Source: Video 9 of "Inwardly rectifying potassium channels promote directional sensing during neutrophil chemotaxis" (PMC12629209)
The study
The authors examine how the voltage across the plasma membrane relates to neutrophil migration, using zebrafish larvae, human and mouse neutrophils, channel blockers, voltage indicators and light-gated channels.

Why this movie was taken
It is one of a set in which different parts of a migrating neutrophil are stimulated with light; here the target is the tail. A neutrophil migrates spontaneously in the head mesenchyme of a living Tg(lyzC:CoChR-mCherry) larva (3 days post-fertilisation). CoChR is a light-gated channel that lets cations in and is used to depolarise the cell; it is expressed in neutrophils with mCherry, the signal shown here in grey. Single panel, spinning-disk confocal, z-series of eight 2-µm steps per time point, about 10 s apart; the printed clock runs from 00:00:00 to 00:03:53. For stimulation, imaging was paused and a drawn region was lit with a 445-nm laser for 3 s. A box marks the frame and region stimulated. Scale bar 10 µm.

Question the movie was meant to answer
How do the shape, speed and direction of a migrating neutrophil compare before and after light stimulation of its tail?

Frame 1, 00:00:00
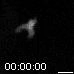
This is a single neutrophil crawling through the loose mesenchyme of a living larva's head, currently branched and between commitments. Work in other neutrophils shows how such a cell moves: Rac, Cdc42 and PI3K signalling drives branched actin at the front, while RhoA and myosin II contract the rear and pull the tail in. The two programmes exclude each other, which keeps one front dominant (PMC8595366). Membrane voltage, set largely by potassium channels, could feed into this polarity by altering calcium entry, the charge of the inner membrane leaflet or phosphoinositide signalling.

The experiment will open CoChR at the tail, letting cations in. Because a cell this small is electrically compact, the voltage change probably spreads throughout it: in another neutrophil of this study that carried a voltage indicator, the indicator dimmed in the front outside the lit box as well as inside it. Calcium entry or other channel effects could still stay local.

Before stimulation, the mCherry-tagged channel outlines a cell about 16 µm in its longest span with three arms: two blunt lobes diverging from the body and a longer, thinner, dimmer arm on the opposite side. The lobes are probably competing fronts, as when a neutrophil probes two paths around an obstacle, and the thin arm is probably the tail. One frame cannot prove this; the next displacement will. mCherry reports where the cell and channel are, not voltage.

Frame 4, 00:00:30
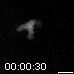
The neutrophil is still uncommitted: it pushes out a new protrusion while its body stays almost in place. Beyond the upper lobe, a faint extension appears by 10 s and grows over the next 20 s into a dim patch reaching about 3 µm past the lobe's original edge. It is probably a thin actin-driven pseudopod, dim because it holds little membrane and volume. It begins as a faint shelf continuous with the lobe's tip, and a dim neck still seems to join the two at 0:30, so a second cell drifting alongside is unlikely.

The lower lobe also persists and lengthens slightly, so neither front has yet suppressed the other. The opposite arm becomes smoother and more compact, and its tip draws in by less than 1 µm. That weakly favours its being the tail, but without body displacement it is not proof. No stimulation box has appeared, so this is the cell's spontaneous baseline: active at the edges, with little net travel.

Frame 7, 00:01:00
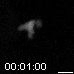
The neutrophil is now investing in the new protrusion: that front fills rather than advances, while the opposite arm shortens. The pseudopod's signal nearly doubles but its outer edge moves less than 1 µm. The cell's total mCherry stays constant, so membrane carrying the channel is being shifted into the pseudopod from the rest of the cell, probably as actin assembles there and cytoplasm is pushed in. The neck joining it to the upper lobe also fills by 1:00, which strengthens the case that it belongs to this cell. The dark gap left beneath the neck could be an obstacle, such as a matrix fibre or another cell, that the neutrophil is reaching around.

The opposite arm's tip draws in by about 1 µm, mostly by 0:50, supporting its identity as the tail, probably through myosin-driven contraction. The lower lobe keeps its length and width, so it has not lost the competition. The body still hardly travels, at under 2 µm per minute, and no stimulation has been marked, so this polarisation is spontaneous.

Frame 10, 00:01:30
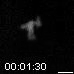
The neutrophil draws in its rear while feeding two fronts at once, so its polarity is clearer along the tail axis but its direction is still undecided. The tail tip retracts nearly 2 µm, mostly after 1:10, faster than before and toward the growing arms. This makes it the likely tail, with myosin II contraction and release of rear attachments the probable cause.

The upper pseudopod sends out a narrow new tip by 1:20, reaching about 2 µm further by 1:30, at an angle to its earlier outward path. The neck joining it to the body also fills further. The lower lobe lengthens by roughly 1 µm and its end broadens, mainly in the last 10 s. Actin assembly probably drives both fronts, perhaps with cytoplasm displaced from the tail helping to fill them.

The central body barely moves. No stimulation is marked yet, so this splitting is spontaneous.

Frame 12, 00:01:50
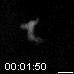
The neutrophil is resolving its competition: the lower lobe becomes the leading front while the upper pseudopod collapses. The lower front turns sharply away from the tail side and extends about 2 µm by 1:40, then roughly 3 µm more by 1:50, ending in a dim, ragged fan with a small side spur. This shape and speed suggest a thin, actin-driven pseudopod that is still branching.

Over the same period the upper pseudopod narrows, then loses its outer bulge, leaving a short stub. The growing front may be suppressing its rival by drawing away shared Rac activators, actin or membrane, or by raising tension. Losing its grip on the surrounding tissue could also explain the collapse.

The tail tip hardly moves, so its earlier retraction has paused, and the body also remains nearly in place. The new front has therefore not yet pulled the cell forward. No stimulation is marked, so this choice of direction is spontaneous.

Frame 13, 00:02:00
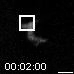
The neutrophil has committed to the lower front just as its rear is targeted, which supports the earlier identification of the tail. The box, about 11 µm wide, covers the tail arm and the adjoining upper body, which hold roughly half of the cell's mCherry signal, so CoChR would be lit across the whole rear half rather than only at the tip.

The leading pseudopod advances about another 3 µm and forks, with a brighter main branch and a shorter side branch growing from the earlier spur. Actin assembly is probably continuing at both tips, so the front is still exploring locally. Only a faint trace of the rival upper stub shows beyond the box, whose border hides the rest, so its collapse cannot be called complete. The box edge also hides the tail tip.

The clock is still on its 10 s rhythm and ends 3 s off it, so this frame was probably taken before the 3 s pulse. These changes are therefore best read as the pre-stimulation baseline, not a response to depolarisation.

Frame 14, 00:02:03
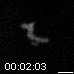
The neutrophil keeps its polarity through what is probably the stimulation itself: the clock has moved only 3 s, matching the pulse, so this is likely the first view after it. CoChR itself opens and closes quickly, but the voltage may still be shifted now. In another neutrophil of this study with a voltage indicator, the signal was lowest in the first frame after the box and recovered through most of the cell body only about 10 s later. Slower effects on calcium, Rac or myosin may be just beginning.

The targeted tail shows no obvious collapse or new protrusion, and remains a blunt arm joined to the upper body. The rival upper stub survives as a short spike at the corner of that body. The cell's mass is already on the move: its centre has shifted about 2.4 µm toward the new front since 1:50, the largest step so far.

The leading branch becomes thicker and blunter and advances about 1 µm, probably as membrane and actin fill it. The side branch loses its pointed tip and rounds into a lobe nearer the bend, without losing signal. This is as much remodelling as in a usual 10 s step, so the true interval may be longer than 3 s. All of it could continue the earlier spontaneous behaviour, so none can be credited to depolarisation.

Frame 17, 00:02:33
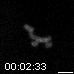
The neutrophil keeps its front and rear after tail stimulation and goes on transferring its body into the front, as it had begun to do before 2:03. Its centre moves about 4.5 µm at a steady 8–9 µm per minute. The tail tip draws in by about 2 µm, fastest in the last 10 s. The rival upper stub stands out as a blunt knob at 2:13 as the body beside it empties, and is absorbed by 2:33, while the upper body narrows into a slim arm with a thin neck. The boxed region's share of the mCherry falls from about 40% to 20%, so myosin-driven contraction at the rear is probably pushing cytoplasm and membrane forward through that neck.

The leading end advances about 2 µm and splits: a spur at 2:13 grows into a rounded lobe beside the main tip. The older side branch swells and its link to the main branch thickens. Actin assembly probably sustains all three projections.

The targeted rear neither stalls nor turns into a front. Its retraction resembles the pre-stimulation episode, and its emptying shows no jump at the pulse, so depolarisation may have had little effect or modestly favoured contraction; this one cell cannot separate these.

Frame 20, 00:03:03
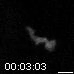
The neutrophil again settles a contest at its front, and about a minute after the pulse its polarity is intact. The rounded lobe that had formed beside the main tip becomes the leading edge: it swells by 2:43 and spreads into a broad, brighter fan by 2:53, advancing roughly 3 µm in all by 3:03. The former main tip withdraws after 2:43 and merges into the body, while the older side branch shrinks to a stub. Rac-driven actin assembly has probably concentrated in the winning lobe, with rival membrane and cytoplasm flowing into it: the leading end's share of the mCherry rises from about 30% to 50%.

The stimulated tail tapers and dims as its tip draws in by about 2 µm, consistent with continued myosin-driven emptying. The cell centre keeps moving at 8–9 µm per minute until 2:53, now heading toward the new lobe, then slows to about 2 µm per minute in the last 10 s. The earlier pseudopod switch preceded stimulation, so this one need not be a voltage effect.

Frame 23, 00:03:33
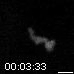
The neutrophil has stalled at its front while its rear keeps coming in, so it shortens by nearly 2 µm instead of travelling. The leading fan stops advancing: its outer edges stay within about 0.5 µm of where they were, and it becomes a rounder, more compact lobe. Actin assembly there is probably now balanced by retrograde flow or by resistance from the tissue ahead. The translocation that had carried the cell since before the pulse has therefore ended, with the centre moving less than 3 µm per minute.

The stimulated tail narrows and its tip draws in by just over 1 µm, mostly after 3:13, which fits continuing myosin contraction. The region around the old side-branch stub thickens into a wedge, probably as the stub is absorbed and material from the tail passes through. The few percent of mCherry leaving the tail is shared between mid-body and leading lobe, so the front still receives membrane although it does not advance.

About 90 s after the pulse, the same end is still the rear. Because the cell also retracted its tail without advancing before stimulation, this pause cannot be assigned to depolarisation.

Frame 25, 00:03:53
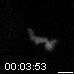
The neutrophil splits its front again instead of resuming travel. By 3:43 one corner of the compact leading lobe tapers outward, and by 3:53 it is a slim arm reaching about 1 µm farther, separated from the rounder, brighter lobe by a deepening notch. Actin assembly is probably concentrating at this corner while the membrane between the two arms draws back. The rounder lobe pulls in slightly but still holds more mCherry, so the contest is unresolved.

The tail tip draws in by only about 0.5 µm, so its retraction has nearly paused, although the arm continues to thin and dim. The membrane it loses goes mainly into the mid-body, whose share of the mCherry rises slightly while the leading end's hardly changes.

Nearly two minutes after the pulse, the stimulated end remains the rear, with no lasting protrusion or reversal visible. Front splitting, pauses and turns occurred on both sides of the pulse. Tail depolarisation therefore produced no clear change here, but one cell without a light-only control cannot exclude a subtle one. A refractory rear could explain it: in neutrophil-like HL-60 cells, myosin II at a strong rear blocks local receptor stimulation (PMC8595366), though whether it also blocks a voltage stimulus is not known from this movie.

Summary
A migrating neutrophil keeps one actin-driven front and one myosin-contracted rear, which in other work exclude each other (PMC8595366). The mCherry-tagged CoChR shows only shape and position here, so the molecular steps are inferred. Until 1:30 the cell was three-armed and nearly stationary, feeding two competing fronts while drawing in its tail. From 1:30 to 1:50 the lower front turned and extended while the upper one collapsed to a stub. By 2:00, when the rear was boxed for stimulation, the cell was already stretching along its new course and its mass was moving forward. After the probable pulse (2:00–2:03), this continued: the tail retracted, the stub was absorbed by 2:33 and the rear emptied through a thin neck. By 2:53 a lobe that began as a spur at 2:13 had become a broad leading fan. Travel then nearly stopped while the tail went on narrowing. By 3:53 the front was splitting again. The stimulated end stayed the rear throughout.

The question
The movie answers partly. Shape changed from compact and branched (about 17 µm long until 1:30) to elongated with a tapering tail (22 µm at 2:03, up to 25 µm at 2:53), but elongation was under way before the pulse. The cell centre moved at 1–3 µm per minute until 1:40 and sped up before 2:03, covering 4.7 µm by then. It held 8–9 µm per minute until 2:53, then nearly stalled, covering 8.5 µm after the pulse. The faster phase therefore began before stimulation. The turn also came first: the front took its new direction by 1:40, and the body followed that bent path, later heading toward the new lobe. Tail stimulation caused no visible reversal, new tail protrusion or immediate arrest. The boxed region's share of the mCherry fell from about 40% to 8% in a minute; in the companion movie with a pulse on a side pseudopod, the signal in the box roughly tripled, although that growth had also begun earlier. Whether the pulse helped migration, or contributed to the later stall, is unresolved: this is one cell, with no light-only control and no voltage readout.

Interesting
First, the winning front is repeatedly a newer or side protrusion, as when the spur of 2:13 overtook the main tip. Competition for Rac activators, resistance ahead, or the local negative feedback on Rac found at the fronts of HL-60 cells (PMC10553818) could decide this. I am confident of the switching, not the cause. Imaging a PI3K or Rac sensor with actin would test it.

Second, tail retraction and front advance separate in time, before 1:30 and after 3:03. The rear's mCherry share falls steadily from before the pulse, while the mid-body's stays near 33–37% after 3:03, so material seems to pass through rather than pile up there. I am confident of the uncoupling. Volumetric imaging with myosin reporters or mild myosin inhibition would show what drives the flow.

Third, the bend in the body stays within about 1 µm of one place from 2:13 to 3:53 while the cell centre moves about 7 µm, and the old side-branch stub drifts only about 2 µm. A tissue obstacle or an attachment could hold the bend. I am confident of the fixed bend and unsure of its cause. Labelling matrix and neighbouring cells, or an integrin or talin reporter, could distinguish these.

